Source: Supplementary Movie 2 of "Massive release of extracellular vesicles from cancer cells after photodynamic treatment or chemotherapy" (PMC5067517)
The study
The authors treat cultured human prostate cancer cells (PC-3) with photodynamic therapy, in which a photosensitizer drug is activated by light, or with the chemotherapy drug doxorubicin, and ask whether and how these treatments affect the release of extracellular vesicles.

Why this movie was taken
It shows living PC-3 cells and the surrounding culture medium at a set time after photodynamic treatment. Cells were loaded with the photosensitizer Foscan (m-THPC) at 0.2 µM; the methods give a 2-hour incubation, rinsing, an overnight chase, then 5 s of 470 nm light (7.5 J/cm2) under the microscope. Single panel, time-lapse optical microscopy in grey levels, with no fluorescent marker shown; contrast looks strong. The printed label "1h after stimulation" means about 1 hour after light exposure; it is not a running clock. Playback is accelerated 20 times; the frame interval is not stated. No scale bar is visible in the frames seen. No untreated control is shown in this panel.

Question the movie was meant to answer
What do the cells and the medium around them look like about 1 hour after light exposure, and what, if anything, moves there and how?

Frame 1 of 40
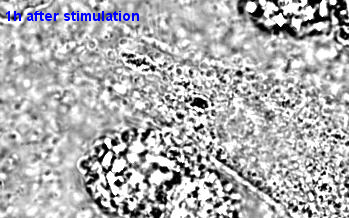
These are PC-3 prostate cancer cells about an hour after photodynamic treatment. PC-3 cells normally lie spread on the dish, carrying organelles along microtubules and releasing a modest flow of vesicles: exosomes from endosomes, and larger microvesicles that bud from the plasma membrane. Foscan is lipophilic and, in other work, gathers in internal membranes such as the ER and Golgi. Light makes it generate singlet oxygen, which oxidises lipids and proteins within nanometres of the drug, so damage begins in membranes; calcium entry, loss of cortical anchoring and blebbing can follow. The experiment asks whether this injury makes cells shed vesicles.

The cells already look stressed, although no untreated control is shown. Two have compact, coarsely granular, strongly refractile bodies, as expected of cells that have retracted and thickened, while a broader cell between them remains spread and packed with fine granules, probably organelles and vacuoles. A thin straight strand beside the lower compact cell could be a retraction fibre or a folded cell margin. Beyond the obvious cell bodies lie many small dots and rings, candidates for shed vesicles, but debris or a thin, out-of-focus lamella could look similar, and strong contrast exaggerates both. Free vesicles should jitter by Brownian motion; organelles should stay confined or run along tracks.

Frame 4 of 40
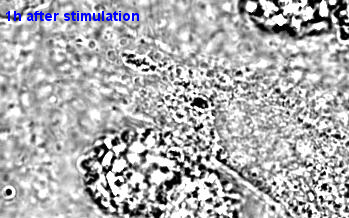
The particles in the medium behave as freely suspended bodies, while the cells hold their shape. Away from the thick cell bodies, the pattern of dots rearranges so completely between frames that most cannot be followed, as expected if small particles diffuse quickly and drift through the focal plane; image noise may add flicker. Under this traffic, the spread cell seems to continue past its narrow process as a thin sheet: a faint edge flanks each side of the process, and the lower one curves on beyond the tip, in the same place from frame to frame. Part of the apparently empty area is therefore probably lamella, with free bodies passing over it. One larger round particle comes into view left of the lower compact cell and moves a short way inward. It could be a shed microvesicle or debris, and its release was not seen.

By contrast, several rings near the tip stay almost in place. They lie between the two edges, so they are probably vesicles or vacuoles inside the sheet, or particles stuck to it. The compact cells keep nearly the same coarse granule pattern, and the spread cell's dark inclusion stays put while the fine granules around it shift only locally. I see no budding or new bleb, so the particles' source remains open.

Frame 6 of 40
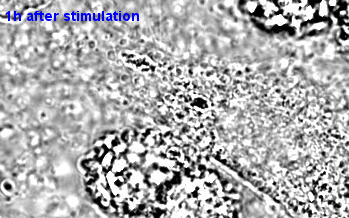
The suspended particles now separate by mobility, as expected if size and attachment govern their motion. The larger round particle left of the lower compact cell wobbles a short distance in changing directions. The inward step I noted earlier is therefore better read as Brownian jitter, perhaps with slight drift, than as directed travel. Smaller dots still cannot be followed: one with a dark core appears in open medium in the current frame with no visible path from a cell, so it probably diffused into focus.

The rings around the spread cell's process tip keep their places, but some switch between pale and dark. They could be vesicles tethered to membrane or dish and bobbing slightly in height. A small elongated body beside one ring turns, then is lost, either by drifting off or by leaving focus.

The cells keep their outlines and coarse granule pattern. A faint new contour beside the lower compact cell's bottom edge could be an early bleb or a passing particle; one frame cannot decide.

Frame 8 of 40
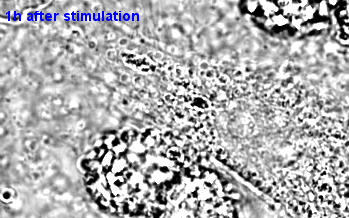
The cells still hold their shape while the medium around them reshuffles, so nothing here shows vesicles being released. The faint contour at the lower compact cell's bottom edge is gone, which argues against a growing bleb and favours a passing particle or a brief focus change. The dark-cored dot in open medium is also lost within one frame, as expected for a small body diffusing out of focus. A small ring now lies just off the same cell's upper edge, but no bud preceded it, so it could equally have drifted in.

The larger round particle makes two short steps in roughly the same direction, along the dish rather than toward a cell; slow drift may add to its Brownian jitter. Rings at the spread cell's process tip stay put, supporting attachment or confinement. In the spread cell, a smoother area beside the dark inclusion probably marks the nucleus, which excludes organelles. A faint rounded patch within it keeps its place from frame to frame and could be a nucleolus, although small bodies above the cell blur its outline.

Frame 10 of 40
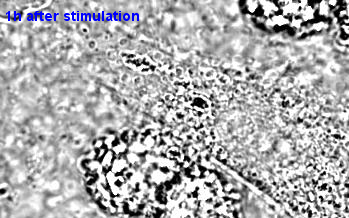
The cells remain quiet while the medium keeps turning over, so the particles' motion still looks passive. The larger round particle shifts farther from the lower compact cell, then changes direction slightly at the edge of view. That fits Brownian jitter on a slow drift, and no attachment or motor needs to be invoked. A dark-cored dot appears just beyond the rings at the spread cell's process tip with no visible path; it probably diffused into focus, while the neighbouring rings hold their places.

The small ring beside the compact cell is no longer distinct, as expected of a mobile particle. The rounded patch in the spread cell's nucleus dims but stays where it was, so it is more likely a fixed structure, probably a nucleolus, crossed by particles above it. Around the nucleus, organelle clusters change contrast more than position, with no clear long-range transport. An oblique, elongated feature now lies along the spread cell's upper margin. It could be a membrane fold or small ruffle, or overlapping particles; its persistence will help decide. I see no bud detach.

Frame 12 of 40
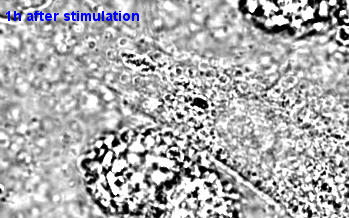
The suspended bodies keep moving in three dimensions, and that motion accounts for most of the change while the cells hold their shape. Between the spread cell's process and the lower compact cell, a broad pale disc with a dark surround appears abruptly, then tightens into a smaller bright spot. Rather than a vesicle swelling and shrinking, this is probably a body above or below the focal plane changing height. The larger round particle flips from dark to pale and back at the edge of view, and the dark-cored dot near the process tip shifts away and is lost; the ring beside it barely moves, so it still looks tethered.

The oblique feature on the spread cell's upper margin fades, then something similar returns slightly displaced with a ring beside it. That weakens the ruffle reading and favours particles passing over the edge. A rounded body at the upper compact cell's lower margin now has a clearer rim; it could be a bleb or an adhering vesicle, but no detachment is visible.

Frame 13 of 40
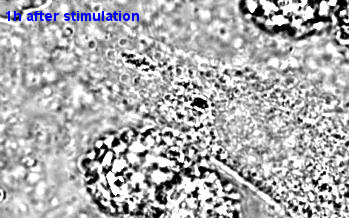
The medium turns over again while the cells stay put, and the contrast between free and held particles sharpens. A dark-rimmed ring appears beyond the spread cell's process tip with no path leading from the cell. Close by, an older ring and its neighbours keep their positions, so their stability probably reflects tethering to the dish or membrane, or confinement in a thin extension, rather than still medium. The bright spot between the process and the lower compact cell is no longer recognisable, as expected of a body moving through focus.

The oblique feature and its ring have left the spread cell's upper margin, exposing the granules beneath; this further favours particles crossing over the cell rather than a ruffle. The rounded body at the upper compact cell's margin loses its clear rim without a visible detached product, so a focus change is as likely as bleb remodelling. Granules in both compact cells largely keep their arrangement, with no sign of shedding over this interval.

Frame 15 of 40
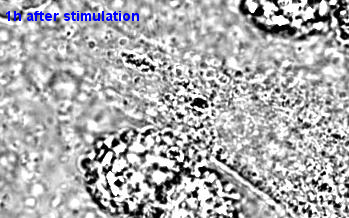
The spread cell's thin sheet shows again through the traffic above it. Fine oblique lines flank the process in the last two frames, along the courses its edges have kept so far, so they are probably the borders of a spread lamella, with or without fibres, rather than passing particles. The rings near the process tip lie between these borders, which gives them a simple reason to hold position: they are inside the sheet or stuck to it.

The dark-rimmed ring beyond the tip breaks into a short bar, then a dark-cored spot, yet stays within about its own width. It is probably tethered or slow, and changing height or orientation, rather than freely diffusing. Free bodies still turn over: the larger round particle is lost at the edge of view, while a broad, dark-edged pale disc, probably a defocused body, lies beyond the process tip. It may be the disc seen earlier between the process and the lower compact cell, now carried away from them. Both compact cells keep their granules and outlines, and no budding is visible.

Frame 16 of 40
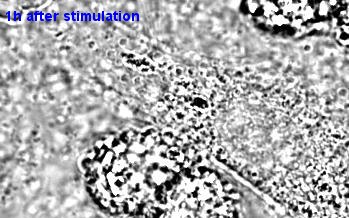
The border of the spread cell's thin sheet shows more clearly: a fine oblique line runs along the lower flank of its process toward the lower compact cell, on the course kept by the fainter lines before it. A fixed lamella edge that passing bodies only partly hide would look like this. The rings near the tip stay put within the sheet.

Beyond the tip, the dark-cored spot is gone and a short oblique bar lies more than a spot's width away. If they are the same body, my tethering reading was too strong: a loose, elongated particle tumbling between end-on and side-on views would fit better. The broad pale disc becomes smaller and less regular and shifts farther from the cells, as a free body drifting and changing height would.

A distinct ring now sits in the medium below the upper compact cell, near an earlier faint spot. It could be a vesicle coming into focus; no bud preceded it. Both compact cells keep their granules.

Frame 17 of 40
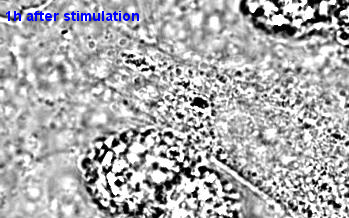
The spread cell's process probably carries a thin, fibre-bearing margin, because the fine line on its lower flank persists, with more near-parallel lines between it and the lower compact cell. Persistence through such heavy turnover in the medium favours a lamella edge, folds or retraction fibres over passing particles. A small dark body beside this line keeps its place, as do the rings near the process tip, consistent with attachment or confinement.

Beyond the tip, the short bar is displaced by about its own length, looking thicker and still oblique. This supports a loose body moving and perhaps rolling, and further weakens my tethering reading. The ring below the upper compact cell is gone, as expected of a free vesicle or particle leaving focus, while the rounded body at that cell's margin regains its rim in place, favouring a focus change over bleb growth.

A faint arc borders a smooth area left of the lower compact cell; it could outline a thin bleb or lamella, but needs to persist. No detachment is visible.

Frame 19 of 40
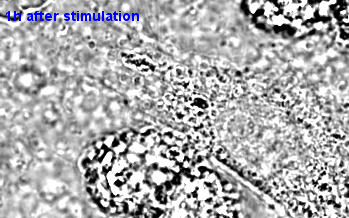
A fairly large free body is being carried away from the cells, while the cells again hold their outlines and show no budding. The broad, dark-edged disc followed since it lay beyond the spread cell's process tip moves farther out in steps of roughly a third of its width, and its centre tightens and brightens. Steps that keep one main direction are better explained by slow flow than by Brownian motion alone, which adds the sideways wandering. A large vesicle, bleb or debris fragment would fit; its defocused width overstates its size, and its origin is unknown.

The faint arc left of the compact cell is gone, so a passing or defocused particle is likelier than a bleb. Beyond the spread cell's process tip, the short bar thins, then a pale ring lies in nearly the same place. If this is one body, it has turned or changed height without travelling far, so loose tethering is possible again. The ring beneath the upper compact cell returns for a frame close to its earlier place, so it too is slow or loosely held.

Fine lines remain on both flanks of the process, as fixed sheet borders would.

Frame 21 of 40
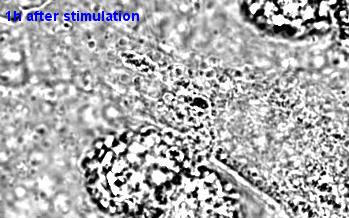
The large body in the medium keeps drifting away from the cells in two similar steps and then spreads at the edge of view into a broad patch with two bright areas. Its steady direction over many frames supports slow flow carrying it on top of Brownian motion. The final change probably reflects height or a second overlapping body; splitting cannot be claimed.

Two pale discs appear side by side between the spread cell's process and the lower compact cell, with no bud or connecting path beforehand. They are probably large vesicles or debris moving into focus range, and their nearness to the cell does not prove that it released them.

Beyond the process tip, a small dark-cored body stays in place and keeps its dark centre inside an unchanged pale rim, which supports attachment to the spread cell's sheet or enclosure in it. The fine lines flanking the process vary in sharpness but keep their courses, as sheet borders partly hidden by passing bodies would.

A pale border along the upper compact cell's lower edge could be a thin lamella or a focus effect. Both compact cells keep their granules, with no visible shedding.

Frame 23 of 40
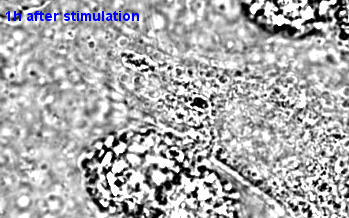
The spread cell shows a change of its own: inside its process, beside the paired rings, a faint rounded rim now outlines an oval body about twice as wide as a ring, where the granular pattern had no clear outline before. It could be a vacuole swelling, a bleb rising from the surface, or an existing structure coming into focus; nothing leaves the cell.

In the medium, free bodies keep drifting and changing depth. Of the two pale discs between the process and the lower compact cell, one first moves away and elongates while the other barely shifts; then neither can be recognised. Such separate motions fit free vesicles or debris better than a paired bleb anchored to a cell. A compact pale body beside the lower compact cell makes only short steps, so it is probably larger or closer to the dish than the untraceable dots.

The small dark-cored body beyond the process tip holds its place, strengthening the case for attachment. Near-parallel lines again flank the process, best explained by the borders of the thin sheet, perhaps with fibres or folds. The pale border beneath the upper compact cell weakens without any outline change, favouring a focus effect. Both compact cells keep their coarse granules, and the spread cell's dark inclusion stays fixed.

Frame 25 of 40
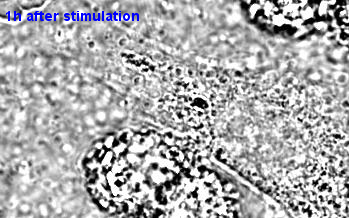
The spread cell's surroundings still hold two populations, freely diffusing bodies and held ones, and neither shows release under way. Beyond the process tip, the small dark-cored body keeps both its place and its appearance while nearby dark dots vanish within one frame, as expected if it is attached to the dish or to a fine extension of the cell. Close to it, an elongated body seems to lose its dark core and then shows it again slightly displaced, probably by tumbling or changing height.

A bright round body comes into focus between the process and the lower compact cell, then barely moves for a second frame. It may be a larger vesicle or debris fragment, slowed by its size or by contact with the dish; no bud preceded it. The pale body I followed beside that cell can no longer be identified with confidence.

The process keeps its flanking lines, supporting a thin margin or retraction fibres. Both compact cells keep their outlines and coarse granules.

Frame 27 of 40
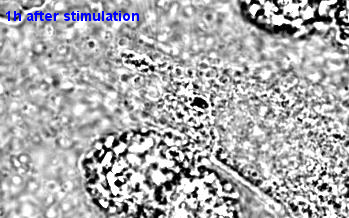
The cells hold steady while one free body moves away from the spread cell's process tip, so passive transport still explains the clearest motion. This body, the elongated one I saw regain its core, takes two similar steps away from the tip, changing from a dark-cored ellipse to a small ring and then a paler one. It is probably tumbling and changing height on slow drift; its source is unseen. The dark-cored body nearby does not move, so any flow in the medium does not dislodge it. Beneath the process, a faint ring darkens into a spot in place, as a held vesicle shifting in height would.

The lines flanking the process look broken: the lower ones become short bands, and a bright oblique bar on the upper flank shifts toward the cell body. Both borders nevertheless keep their overall courses, so free bodies crossing in front of a fixed sheet edge explain this better than a moving membrane. The oval rim inside the process remains, slightly clearer. Both compact cells keep most of their granules, and no budding is visible.

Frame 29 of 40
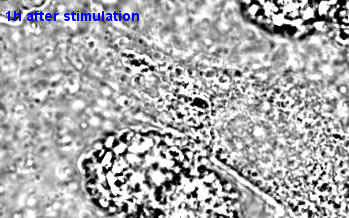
The spread cell's thin sheet keeps its borders while free bodies turn over around it. On the upper flank, the bright bar gives way to a longer, fainter line along the same course, and lines on the lower flank persist toward the lower compact cell, as a fixed edge would once a passing body has left it. Beyond the process tip, within the sheet, the dark-cored body still holds its place. The oval rim in the process is now distinct, so it is a lasting feature of the cell, a vacuole or bleb, rather than a particle crossing it.

Between the dark-cored body and the lower compact cell, a faint arc becomes a narrow, rounded-ended loop in nearly the same position. It could be a tubular vesicle, a fine membrane extension or overlapping particles. A small pale ring also appears just above the compact cell without a preceding bud, so it probably came into focus.

The lower compact cell keeps its granules. In the upper one, a pale body near the lower rim that was elongated earlier has become rounder and the dark rim below it is broken, so its contents slowly rearrange, without visible shedding.

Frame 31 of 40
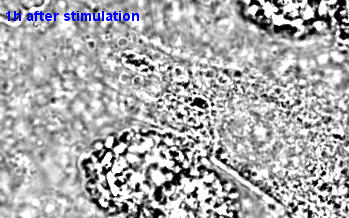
The bodies around the spread cell's process behave as held vesicles that change height or tilt without travelling. Below the process, a dark spot becomes a pale ring and stays one, while the neighbouring ring darkens and then reopens, each within about its own width. A ring just above the process becomes more complete in place. Such independent contrast changes side by side argue against a single focus shift and fit small, separate bobbing motions of vesicles inside the thin sheet or stuck to it. The dark-cored body beyond the tip also stays put, and the larger oval outline beside the paired rings persists.

The narrow loop I noted last time is gone within one frame, so it was probably overlapping or passing particles rather than a fine membrane extension. Free bodies elsewhere in the medium still cannot be traced. The lines flanking the process vary in sharpness but keep their courses, as sheet borders would. The compact cells keep their outlines and nearly all their granules from frame to frame, and I see no bud or detachment.

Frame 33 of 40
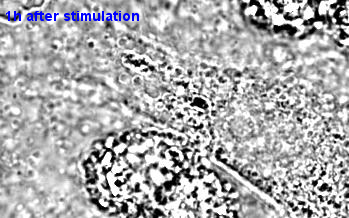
The spread cell's thin sheet shows its full lower border for a moment. The line on the lower flank continues as a long, shallow arc beyond the process, then breaks into shorter, thicker bands as free bodies crowd it. The arc follows the course that fainter pieces have kept since the start, so it is the existing edge of a spread lamella coming clear, not a new protrusion.

The dark-cored body beyond the tip, the two rings below the process and the small dark body on its flank all keep their places; most lie within this border, consistent with vesicles inside the sheet or attached to it. Farther out, another dark-cored particle appears with no path from a cell, probably by diffusing into focus. Within the spread cell's smooth nuclear area, the faint rounded patch persists while pale spots beside it fade, fitting a nucleolus with particles passing above. The oval outline in the process also persists. The compact cells keep their granules over this interval, and none of the cells visibly sheds.

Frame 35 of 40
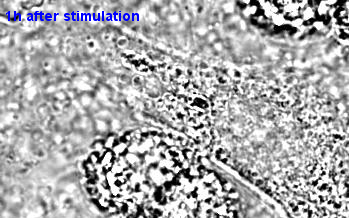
The spread cell's sheet remains in place around its process. A long line on the upper flank becomes continuous past the process tip, and paired lines on the lower flank sharpen near the lower compact cell. The straight strand beside that cell and a pale border beneath the upper compact cell also become clearer, so a slight focus shift may be revealing existing edges; protrusion cannot be claimed. A cluster of pale bodies now covers the curved lower border beyond the process, which breaks its outline without showing that the membrane moved.

Beyond the tip, the dark-cored body stays put and gains a paler surround, while several dark dots farther out come and go. The rings beside the process also hold position, again separating held from free bodies, and the oval outline next to them persists. The rounded patch over the spread cell's nucleus is harder to see through passing bodies but has not shifted. The compact cells keep their granules over this interval, with no visible budding.

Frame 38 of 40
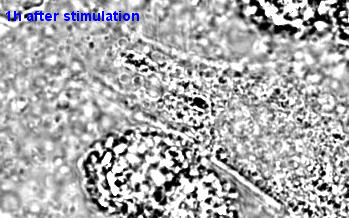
The spread cell's thin sheet reaches well past its process and keeps its position. Strands on the lower flank run near-parallel along the border that has recurred since the start, while the upper-flank line continues back along the cell's side. Neither border has advanced or retracted measurably, so the cell shows neither protrusion nor withdrawal here; what varies is how many free bodies hide the edge.

Beyond the tip, the dark-cored body and a smaller dark dot beside it stay together within the sheet, so both are probably inside it or attached to it. The body's pale surround brightens on one side and then fades, as a slight tilt, a height change or a passing particle would cause. The paired rings below the process and the oval outline beside them also hold, while the pale cluster in the medium reshuffles beyond recognition, as free bodies would. The compact cells keep their outlines and most granules, with no visible budding.

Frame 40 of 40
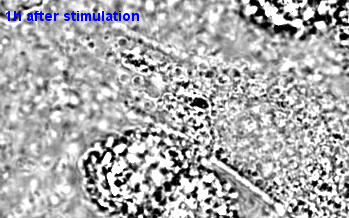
The medium stays crowded with freely moving bodies to the end, while the cells still show no shedding. Free bodies hide the outer border of the spread cell's sheet again, but its course is unchanged, and the lines close to the process and near the lower compact cell are still clear.

Beyond the tip, the dark-cored body and its small neighbour stay together, while a second dark dot appears beside them for one frame and leaves, contrasting held with free bodies. Since the start, the dark-cored body's centre has gone from grey to nearly black inside a rim of unchanged size, while the ring above the process mostly kept its grey centre until it darkened in the last frame. A slow change in that body's height or contents would fit, and uniform refocusing would not. The oval outline in the process remains.

Overall, the motion in the medium looks passive: Brownian, with occasional drift. The compact cells have kept their outlines, but their granules have slowly rearranged. Many free bodies could be vesicles shed earlier, within the hour after light, but without seen budding or an untreated control, this movie cannot show their origin or that treatment increased release.

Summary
Foscan gathers in internal membranes, mainly ER and Golgi in another tumour cell line (PMC2376781). When lit, it makes singlet oxygen, which oxidises nearby lipids and proteins; in other work such injury can lead to blebbing and vesicle release. About 1 hour after light, these PC-3 cells change little and slowly. From frame 1 to frame 40, two compact, coarsely granular cells and a spread, finely granular cell keep their main outlines. The compact cells' granules slowly rearrange, and one pale body near the upper cell's rim rounds up between about frames 14 and 28. In the spread cell, an oval outline appears inside the process at about frames 19–24 and stays, perhaps a swelling vacuole, a bleb, or a structure coming into focus. The label is not a clock and the frame interval is unknown, so only frame numbers can time events.

The spread cell continues past its process as a thin sheet whose borders keep their place throughout; single frames show only pieces because free bodies pass in front. Rings and dark-cored bodies within the sheet hold position and change contrast separately. Elsewhere the medium changes throughout: small bodies rearrange within one frame, while larger ones make short steps or drift, the clearest being a defocused disc carried away from the cells over frames 15–22. No budding or detachment was seen.

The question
The movie answers the question partly. It shows clearly that, about 1 hour after light, granular cells sit almost still in medium crowded with small moving bodies (frames 1, 12, 19, 29 and 40). Their motion looks passive: Brownian jitter with occasional drift, best seen in the larger bodies of frames 2–10, 15–22 and 25–28. Held bodies in or on the spread cell's sheet mainly change contrast in place.

This movie alone cannot show that these cells released the bodies or that treatment increased their number: no release was seen, there is no untreated control, and size cannot be measured without a scale. The study's other movies support a vesicle reading. One hour after treatment, bodies in the medium carry the dye that stained the cells' membranes (Supplementary Movie 3). In collected medium, stained particles number roughly 50–85 per frame at this Foscan dose but only 1–4 in the untreated, starved control (Supplementary Movie 4), although display settings may differ. Vesicles are therefore the likeliest identity for most free bodies here, with debris not excluded for any single one.

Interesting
First, bodies within the spread cell's sheet stay put while neighbours diffuse. They could be vacuoles or endosomes inside the sheet, or shed vesicles stuck on it. I am confident they are held, but unsure on which side of the membrane. One darkens steadily inside an unchanged rim while a neighbouring ring mostly does not, so they differ in height or contents. A membrane dye with TIRF and gentle flow would separate these options.

Second, neighbouring cells differ: two are compact and coarsely granular, one spread and finely granular. Unequal drug uptake is plausible, since Foscan fluorescence differs between cells in Supplementary Movie 1, where a coarse, refractile cell also raises rounded bulges after light. Pre-existing differences, such as cell cycle stage, remain possible. Imaging the same cells before and after light, with Foscan fluorescence and death markers, would test it.

Third, granules show no clear long-range transport. In Supplementary Movie 1, at ten times the dose, granules move vigorously before light and much less just after it: one cell's frame-to-frame similarity rises from 0.82 to 0.94. Light may therefore arrest organelle movement, perhaps through ATP supply, motors, microtubules or crowding. My confidence is moderate for the arrest there and low for its cause, and that movie's field and focus shifted at exposure. Tracking labelled lysosomes and mitochondria at known intervals, with drug-only and light-only controls plus ATP and microtubule reporters, would decide.

